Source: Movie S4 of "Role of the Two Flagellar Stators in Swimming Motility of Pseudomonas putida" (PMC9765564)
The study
Pseudomonas putida is a soil bacterium with several flagella at one cell pole. Its flagellar motors are driven by two stators, MotAB and MotCD. The authors delete one or both and compare swimming in liquids of different viscosity and in semisolid agar, a porous, fluid-filled meshwork.

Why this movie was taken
It is the ΔmotCD (MotCD deleted) example in a set that also covers wild type and ΔmotAB in agar. The parent strain is KT2440 FliC S267C, whose flagellin can be dye-labelled. Flagella are stained with Alexa 488 maleimide (a green-emitting dye) and the cell body with FM 4-64 (a red-emitting dye); the display colours are presumably green and red, but the caption does not say. The two channels were recorded simultaneously with image-splitting optics, 60× objective, close to the surface, at 100 frames per second according to the methods. Single view; no clock or scale bar is visible in the frames checked. The related mode analysis used 0.25% agar; the caption gives no concentration.

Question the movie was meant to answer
Where is the flagellar bundle relative to the cell body as a ΔmotCD cell moves in agar (pushing behind, pulling in front, or wrapped around it), and does this change?

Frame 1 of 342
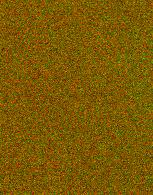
Pseudomonas putida swims by rotating a tuft of helical flagella anchored at one cell pole. Each filament, built of flagellin FliC, is turned through a flexible hook by a rotary motor. Stator complexes anchored around the motor let ions flow across the inner membrane and convert that energy into torque on the rotor. Known work shows that the filaments gather into a bundle, which can push from behind, pull from in front, or coil around the body and screw it forward; switches in rotation direction, together with load on the filaments, move the cell between these modes. In this ΔmotCD strain, MotAB is the only stator left, so the movie asks which modes MotAB-driven motors can produce and switch between in agar, where narrow pores obstruct the cell and load the bundle.

At this moment no swimmer can be identified. Neither the FM 4-64-stained membrane of a body nor an Alexa 488-labelled bundle rises above the camera noise in either channel, including the close-up. Probably no cell has yet swum into the thin focal layer, though a faint, defocused one could be hidden. Bundle position and motility therefore cannot yet be judged.

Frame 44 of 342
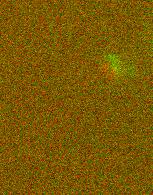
A ΔmotCD cell swims into the focal layer from the edge of the field body first, then its flagella gather in from behind. At first the labelled filaments form a broad haze trailing the FM 4-64-stained body, which fits a pushing bundle. Over the last 0.2 s the body advances steadily by nearly one filament-patch length, too far and too straight for random drift, so MotAB is probably driving it, although flow in the agar fluid cannot be excluded.

In the last 0.1 s or so, the haze contracts into a compact, bent patch against the body, with only a weaker patch farther back. Part of this sharpening is the cell coming into focus, but the filaments also change place relative to the body. The brightest signal seems to run alongside the body; recordings made the same way suggest that the two channels are offset by about a third of a body length, so these filaments may really lie over it. They may be folding toward a wrapped form, or the tuft may be splayed or seen obliquely as the cell turns; the mode is unsettled.

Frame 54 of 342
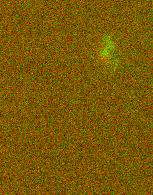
The ΔmotCD cell's filaments are rearranging around its body, more consistent with wrapping than with a pushing bundle. The cell keeps moving at about its entry speed and gains roughly half the length of its bright patch, but its heading turns strongly away from its inward path. The Alexa 488 signal changes from a patch beside the body, with a weaker patch behind, to bent and zigzag forms. Once a probable channel offset is allowed for, filament segments border the body on both flanks and at times cross it.

A helix coiled around a cell and seen from the side would give such a zigzag, and its turning would shift the pattern from frame to frame. MotAB-driven motors probably power this. In other work, pushing and wrapped *P. putida* rotate their bundles in opposite senses, and a direct change from push to wrapped was not seen (PMC5711944), so a motor switch or a brief intermediate may have been missed here. A tumbling cell with a splayed tuft could look similar; the blurred body poles leave wrapping unproven.

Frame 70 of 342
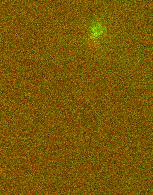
The ΔmotCD cell's flagella shift from lying along the body to clustering mainly at its leading end, so the layout now looks more like pulling than pushing, though partial wrapping remains possible. At first the Alexa 488 signal breaks into angled segments flanking the FM 4-64 signal, rejoins, then splits again. Successive turns of a helix around the body, passing in and out of focus as it rotates, would look like this, which modestly strengthens the wrapping reading. The trailing segment then fades, and the filaments gather into a compact, rounded patch ahead of the faint body.

The cell meanwhile moves forward by most of a patch length in roughly 0.16 s, close to its speed on entry, so MotAB motors are probably still delivering thrust through the rearrangement. The tuft may have unwrapped to pull, although a wrapped-to-pull change was not seen in earlier work on *P. putida* (PMC5711944); or the cell may have tilted so that only its flagellated end is in focus. The rounded patch could also be a splayed or still partly coiled tuft. A fixed channel offset alone could not explain the changing arrangement.

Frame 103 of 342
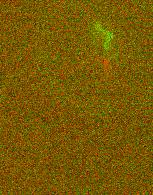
The ΔmotCD cell stalls flagella-first, then backs away with its bundle trailing, so the layout changes from a pull-like one to pushing. For roughly 0.25 s it hardly advances: the filaments stay bunched at the end that had been leading, as a short bent band lying across the cell axis, with the faint FM 4-64 signal behind. A tuft pressed against an agar strand could look like this, though no obstacle is visible.

Within the last 0.06 s or so, the filaments unfold into a long, kinked strand while the body moves about one former patch length in the opposite direction. The body moves farther than the filaments, as if the tuft opened out behind it. In other work, wrapped *P. putida* become pushers in this way: the motors reverse, a loop opens at the flagellated pole, and the bundle whips out as the cell turns back (PMC5711944). MotAB-driven motors have therefore probably reversed rotation, letting the cell back out; elastic recoil of compressed filaments could contribute. The separation of bundle and body argues against wrapping now, and the gap between them is probably partly channel offset.

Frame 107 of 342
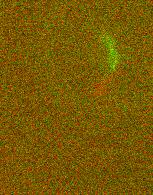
The ΔmotCD cell keeps moving body-first with its bundle trailing, so the backing-out becomes a fast push. In about 0.04 s, the FM 4-64-stained body and the labelled filaments travel the same way by roughly half or more of the bundle's visible length. That is some four times the speed at which the cell entered, and the bundle is still lengthening. Viscous drag stops a bacterium almost as soon as thrust ends, so the motion must still be powered: by torque from the remaining MotAB stators, by filaments that are still unfolding and thrusting the body away, or both.

The filaments stay together as one strand but change from kinked to straighter, then to a sharp chevron, and finally a shallow arc. A rotating helix seen from the side would do this, though 100 frames per second is probably too slow to read its rotation direction. The faint body looks tilted relative to the bundle, perhaps wobbling as it counter-rotates about the flexible hooks, or starting to turn; part of this tilt is probably channel offset. Nothing suggests wrapping here.

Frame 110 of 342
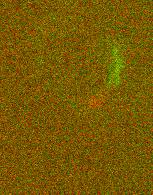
The ΔmotCD cell continues its fast push, body first with the flagella trailing. Over about 0.03 s, the FM 4-64-stained body and the Alexa 488-labelled filaments both advance by roughly two-fifths of the bundle's visible length, with no sign that the backing-out is running down. That sustained speed favours continued thrust from MotAB-driven motors. The steps grow slightly, perhaps from body wobble or falling resistance in the agar.

The filaments bend into a hook at their body-facing end, then a chevron, and finally show two strands there that merge farther back. In earlier work the pushing bundle of stuck *P. putida* turned at about 200 turns per second (PMC5711944), so one exposure here could record both sides of a single rotating helix. Alternatively, some filaments may have come apart from the bundle, as could happen if motors in the tuft differ in speed or direction. Seen only in the latest frame, the split shows neither lasting unbundling nor a mode change; the body remains ahead and uncovered, so nothing suggests wrapping.

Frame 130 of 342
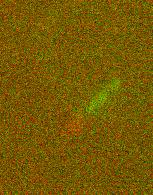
The ΔmotCD cell goes on pushing, but its run nearly stalls. In the first 0.1 s or so, the FM 4-64-stained body advances by about half the bundle's visible length or more. In the next 0.1 s it covers only about a third as much, on a somewhat straighter line away from its tuft. With almost no inertia, the cell slows as soon as thrust falls or resistance rises. The body has probably met an agar strand that MotAB-driven motors cannot readily push past, although no obstacle is visible; a drop in torque or a motor switch about to happen would look similar.

Meanwhile the bundle swings into line behind the body, as trailing filaments do after a turn. The two strands seen earlier close into one within about 0.03 s, so lasting unbundling now looks unlikely. The filaments later broaden toward the body and taper away from it, perhaps a wider sweep or slight splaying of the slowed tuft. They still trail, with no sign of wrapping or reversal.

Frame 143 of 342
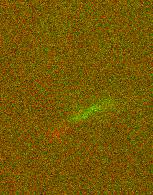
The ΔmotCD cell gets out of its stall without reversing: it stays in push mode and moves off on a slightly turned heading. For about 0.07 s the FM 4-64-stained body makes no clear headway while the filaments trailing behind it change curvature, so the bundle was probably still turning against resistance. Then, in roughly 0.06 s, the body advances by about a third of the bundle's visible length, and the bundle follows and swings by some 20° toward the new direction of travel.

A switch to reverse now looks unlikely as the cause of the stall. The body more probably slid past an agar strand, or its wobble found an opening, letting thrust from MotAB-driven motors move it again; a transient drop in torque remains possible. The Alexa 488-labelled filaments finish as a longer, gently wavy strand, as expected of a gathered helix lying more in the focal plane. The earlier broadening was therefore not lasting splaying. The body remains ahead and uncovered, so nothing suggests wrapping.

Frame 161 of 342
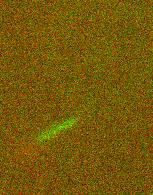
The ΔmotCD cell settles into a steady push, so the escape from the stall has become a sustained run. Over about 0.18 s the Alexa 488-labelled bundle advances by most of its own visible length, without a pause or reversal, and its path closely follows its long axis, as expected when a trailing helix supplies the thrust. The cell moves more slowly than in the escape burst and may slow slightly at the end. MotAB alone therefore probably sustains thrust here, with the body in a more open pore; the lower speed could reflect more drag or less torque.

The filaments stay in one bundle, shifting between a gently wavy and a straighter strand, consistent with a rotating helix. The FM 4-64-stained body stays ahead, more nearly in line with the bundle than before, but dims, probably by leaving focus. That makes its exact tilt uncertain, yet the bundle still trails, with no sign of wrapping.

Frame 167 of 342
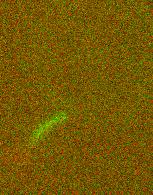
The ΔmotCD cell keeps pushing itself through the agar, still without reversing, though perhaps a little more slowly than before. In about 0.06 s the Alexa 488-labelled bundle advances by roughly a fifth of its visible length, so the MotAB-driven motors are probably still supplying thrust. Its midpoint moves partly sideways to its long axis rather than straight along it, as could happen if the cell is wobbling, starting to turn or being deflected by the agar.

The filaments stay in one bundle, alternating between a nearly straight strand and one that bends near its body-facing end. The bend appears, fades and returns more strongly as a shallow arc, which fits a rotating helix seen at different phases, so it does not by itself show a lasting turn. The FM 4-64-stained body is only a haze ahead of the bundle, probably out of focus. Its tilt cannot be judged, but nothing suggests wrapping.

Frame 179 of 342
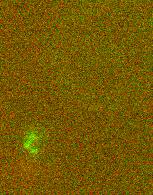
The ΔmotCD cell's trailing bundle swings and collapses toward the body, ending the steady push, probably because the motors are slowing, stopping or switching rotation. For about 0.08 s the Alexa 488-labelled filaments remain elongated but grow broader, especially near the body, while the cell makes little headway. In the last 0.04 s or so, their far end draws in quickly: the strand swings by some 30° and shortens to roughly three-fifths of its former length, forming a bright, hooked patch.

When motors reverse, the load on a helical tuft changes from compression to tension or back, and filaments can buckle near the hooks or change helical form. Motors can also pause: in other work on *P. putida*, longer stops halt the cell and let the bundle come apart gradually (PMC5711944). Either could rearrange the tuft here, perhaps after the body met an agar strand. A bundle tilting out of the focal plane would also look shorter. The FM 4-64 haze still lies mainly ahead of the filaments, so wrapping is not established, and no reversal of travel is visible yet.

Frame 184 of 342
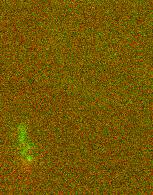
The ΔmotCD cell's filaments spring back out from their collapsed patch into a longer zigzag, so the collapse was brief and did not settle into wrapping. In about 0.05 s the Alexa 488-labelled tuft lengthens by roughly half. Its far end swings sideways and away from the body, while its near end reaches closer to the FM 4-64 haze, which barely moves. The cell therefore makes little net headway and shows no clear reversal.

The sharp, alternating bends fit a helix with larger bends than the gently wavy bundle of the earlier push. MotAB-driven motors may have switched rotation or met a load change, making the filaments buckle and then re-form, perhaps in a different helical shape. A bundle tilting back into the focal plane would also look longer. By the end, the body-facing part is dim and arced, perhaps loosely bundled or partly out of focus. With the body still beyond one end, wrapping remains unsupported, and pushing versus the start of pulling is undecided.

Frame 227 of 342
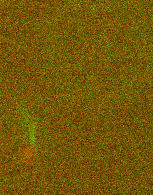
The ΔmotCD cell hangs in place for roughly 0.3 s with its flagella almost at rest, then reverses and travels flagella-first, so push has given way to a pull-like layout. During the pause, the Alexa 488-labelled filaments form a crisp zigzag with a hooked, body-facing end, as expected of a helical bundle. For more than 0.1 s this shape holds nearly unchanged; it then alters only slowly. A rotating helix would change from frame to frame, so the motors have probably stopped or nearly so, either jammed by agar or in a pause of the kind known from other *P. putida* cells (PMC5711944).

In the last 0.1 s or so, the bundle straightens and moves away from its former pushing direction, and the FM 4-64-stained body follows by about a third of the bundle's length. MotAB-driven motors have therefore probably restarted in the opposite rotation and are pulling the cell back. This strengthens the earlier suggestion of a switch, although recoil could contribute to so short a move. The bundle ends dim while the body brightens, probably because the cell tilts through focus. The body stays behind the filaments, which argues against wrapping.

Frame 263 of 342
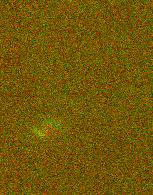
The ΔmotCD cell keeps pulling itself slowly flagella-first, then its filaments seem to fold back around the body, giving the movie's clearest sign so far of wrapping. For about 0.3 s the FM 4-64-stained body goes on creeping toward the filaments ahead of it, at under a third of its steady pushing speed, and covers more than half the former bundle's length without a clear stop. Meanwhile the Alexa 488 signal spreads and almost vanishes while the body signal strengthens, so the bundle has probably tilted out of the focal layer. The continued motion favours MotAB-driven thrust over recoil.

Then, within about 0.06 s, the tuft reappears as a compact patch against the body and becomes a bright zigzag with filament segments on both sides, as expected of a helix coiled around a cell. The body also moves off at a steep angle to its pulling path by about a third of the former bundle's length. In other work a pulling *P. putida* bundle bends strongly near its pole and coils back without a change in rotation, set off by a change in motor torque (PMC5711944); here load from the agar may have done so. A tumbling cell could look similar, and wrapped propulsion has yet to be shown.

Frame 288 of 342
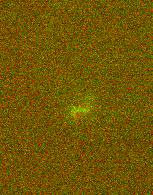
The ΔmotCD cell now travels with its filaments still around the body, which turns the suspected wrapping into probable wrapped, screw-like swimming. In about 0.25 s, body and flagella advance together by rather more than the length of the filament patch, without a clear reversal and at about two-thirds of the earlier steady pushing speed. This sustained progress argues against the tumbling or sideways kick considered earlier, and suggests that MotAB-driven motors can power a wrapped bundle in agar.

The Alexa 488-labelled filaments lie on and around the FM 4-64-stained body, with weak signal extending behind it, as segments, a loop along the path, or a band across the cell. Their pattern recurs roughly every 0.023 s, about 43 times per second, which a rotating coil would produce. The true rate could be an alias at this frame rate, but wrapped bundles of stuck *P. putida* cells turned at about 50 Hz (PMC5711944). Known wrapped cells swim slower than pushers, with the flagellated pole leading; here that pole cannot be identified, and a tuft turning loosely against the body remains possible.

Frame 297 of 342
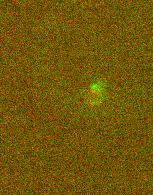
The ΔmotCD cell keeps swimming with its filaments around the body, and it speeds up, which strengthens the case for a wrapped, screw-like mode powered by MotAB alone. In about 0.09 s, cell and flagella advance by close to one filament-patch length without reversing, at nearly twice the average pace of the previous stretch, with most of the gain in the last 0.03 s. A more open agar path or higher torque could explain this.

The Alexa 488-labelled filaments appear as bands crossing the cell ahead of and behind the FM 4-64-stained body, once clearly with the body between them. Successive turns of a coiled helix would look like this, and the bands keep changing at about the 0.02–0.025 s rhythm seen before, which fits continued rotation. The strongest signal ends at the leading end, with a weaker arc along one flank and behind. This hints that the flagellated pole leads, as known for wrapped *P. putida* (PMC5711944), but the end that looks brightest could simply depend on the phase of the coil, and a tuft bunching forward to pull remains possible.

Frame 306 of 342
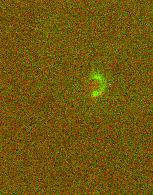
The ΔmotCD cell keeps its filaments coiled around its body, but the fast advance fades into a near-stall. In about 0.09 s it gains only about a third of a filament-patch length, nearly all in the first half, probably because agar blocks it again, though a drop in MotAB-driven torque would look similar.

The Alexa 488-labelled filaments form an arc around one flank of the FM 4-64-stained body, become patchy, thicken into a crescent, cover part of the body as a compact patch, then return to a crisp arc bent around both ends of the body signal. Similar forms return about every second or third frame, as in the run before, so the coil is probably still turning while the cell is held. The arc seems to keep to the same flank, but the body signal is displaced that way throughout, as a fixed channel offset would do; allowing for it, the body lies inside the arc, which favours wrapping over a curled tuft beside it. The brightest signal shifts between the two ends as the pattern changes, so it does not show which pole leads.

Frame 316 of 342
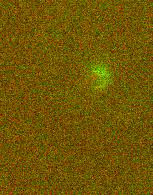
The ΔmotCD cell is probably still turning a bundle coiled around its body, but this yields only slow, uneven progress through the agar. In about 0.1 s it gains roughly a third of a filament-patch length along its earlier heading. It stays nearly still for the first half, then takes one short step. The body may have slipped past an agar strand, although MotAB-driven torque could also have fluctuated.

The Alexa 488-labelled filaments repeatedly change from an arc around one flank of the FM 4-64-stained body into a compact patch partly over it, then reopen. Across this and the preceding stall the pattern recurs about every 0.022 s, so forms 0.05 s apart are about two turns apart. A bundle that turns at nearly the same apparent rate whether the cell runs or is held points to obstruction rather than stopped motors, and argues against a static curled tuft; aliasing at 100 frames per second still hides the true rate. The arc's return to one flank fits the channel offset. The filaments end broader and dimmer, probably from defocus or slight loosening, with no sign of unwrapping into a straight bundle.

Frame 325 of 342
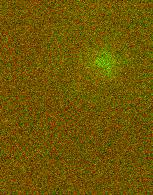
The ΔmotCD cell moves on from its halting progress into a steadier advance while its filaments stay gathered around or against the body, so the wrapped mode probably still delivers thrust. In about 0.09 s the Alexa 488-labelled patch gains a little under half its own length, faster than in the previous stretch and without a clear pause or reversal. The cell has probably entered a more open agar pore, although higher torque from MotAB-driven motors would look similar.

The filaments change from an arc to a compact band at the trailing end, with weak signal ahead, then reopen. The cell then blurs, probably drifting out of focus: the filament patch widens and the FM 4-64-stained body is lost after the first few hundredths of a second. The regular recurrence of filament forms seen earlier can no longer be made out, which the blur alone could explain. Continued rotation and wrapping therefore cannot be confirmed late on, but no straight bundle emerges to suggest unwrapping.

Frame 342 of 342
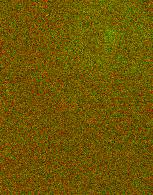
The ΔmotCD cell probably leaves the focal layer by swimming up or down through the agar, so its last mode cannot be read. Within about 0.03–0.05 s the Alexa 488-labelled patch spreads and dims, then becomes a broad, faint halo around a weak centre, as expected of defocus; its total signal over the area hardly falls, whereas bleaching would dim the filaments without spreading them. Over 0.17 s the centre shifts by very roughly one former patch length, so MotAB-driven thrust probably continues, although the haze is too weak to give a reliable speed. The FM 4-64-stained body is not visible, so neither continued wrapping nor unwrapping can be shown.

Across the movie, this one cell entered body-first, probably wrapped briefly, unfolded its tuft into a sustained push, paused, pulled itself slowly flagella-first for about 0.4 s, and then probably swam wrapped with the coil turning. MotAB alone thus appears able to support all three bundle positions in agar, with wrapping the least certain. How often each occurs, and what MotCD adds, requires many cells and the other strains.

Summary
*P. putida* swims by rotating a polar tuft of helical flagella. In ΔmotCD only MotAB supplies torque, and rotation direction and load determine where the bundle sits. Times assume 100 frames per second.

One cell enters body-first, and from about 0.4 s its filaments gather along the body, probably partly wrapped. By about 0.7 s they cluster at the leading end, and the cell stalls. Near 1.0 s the tuft unfolds and the cell backs away fast with the bundle trailing, then pushes until about 1.7 s, interrupted by a stall at about 1.2–1.37 s that it escapes without reversing. At about 1.77 s the tuft collapses, then springs back out. The cell then hangs in place for 0.3 s with its filaments nearly motionless, so the motors have probably stopped. From about 2.18 to 2.57 s it moves slowly but steadily flagella-first.

The filaments then fold against the body near 2.6 s. The cell advances with them around it until about 3.2 s, in bursts and stalls, before leaving focus. Agar obstacles probably cause many of the halts, although none is visible.

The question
The movie answers this for one cell. Bundle position changes, and pushing is the clearest mode: in frames 103–167 the FM 4-64-stained body leads and the Alexa 488-labelled bundle trails.

Pulling is suggested around frame 70 and is better supported in frames 218–257, where travel reverses and continues for about 0.4 s at roughly a third of the steady pushing speed; the filaments leave focus late in that stretch. Wrapping is probable in frames 263–316. The filaments flank or cross a moving body, their pattern recurs at about 41–45 Hz, and the body signal's constant shift to one side fits a channel offset of about a third of a body length. That rate may be aliased, but it is close to the 50 Hz reported for wrapped bundles of stuck cells (PMC5711944). A tuft turning loosely against the body remains possible. Frames 40–64 look similar, without a clear rhythm. Frames 1 and 342 show no readable mode. One cell cannot give mode frequencies or show what MotCD adds. Published comparisons report that in agar ΔmotCD wraps more than twice as often as ΔmotAB (PMC12205082).

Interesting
First, the cell leaves stalls in different ways: by reversing (about 1.0 and 2.2 s) or by slipping onward in push mode (about 1.37 s). In the pause before 2.2 s the filaments stop moving, whereas in the wrapped stall near 3.05 s they seem to keep turning, so a stopped motor and a blocked cell may be told apart. Confidence is moderate for the movements and low for their cause. Imaging cells in microfluidic dead ends, with a chemotaxis mutant that does not switch, would test this.

Second, the tuft shortens to about three-fifths of its length and re-extends within roughly 0.1 s, well before travel reverses. This could be buckling, a motor stop, a failed attempt at wrapping or a change of helical form. Confidence is low to moderate, because tilt could mimic it. Faster three-dimensional imaging would distinguish these.

Third, the two changes of mode resemble those known from liquid: wrapped to push by unfolding at about 1.0 s, and pull to wrapped at about 2.6 s. The pull is slow, so load on a leading tuft may fold it back. Confidence is low from one event each. Comparing pull-to-wrap rates across viscosities and agar pore sizes, in all the stator strains, would test it.

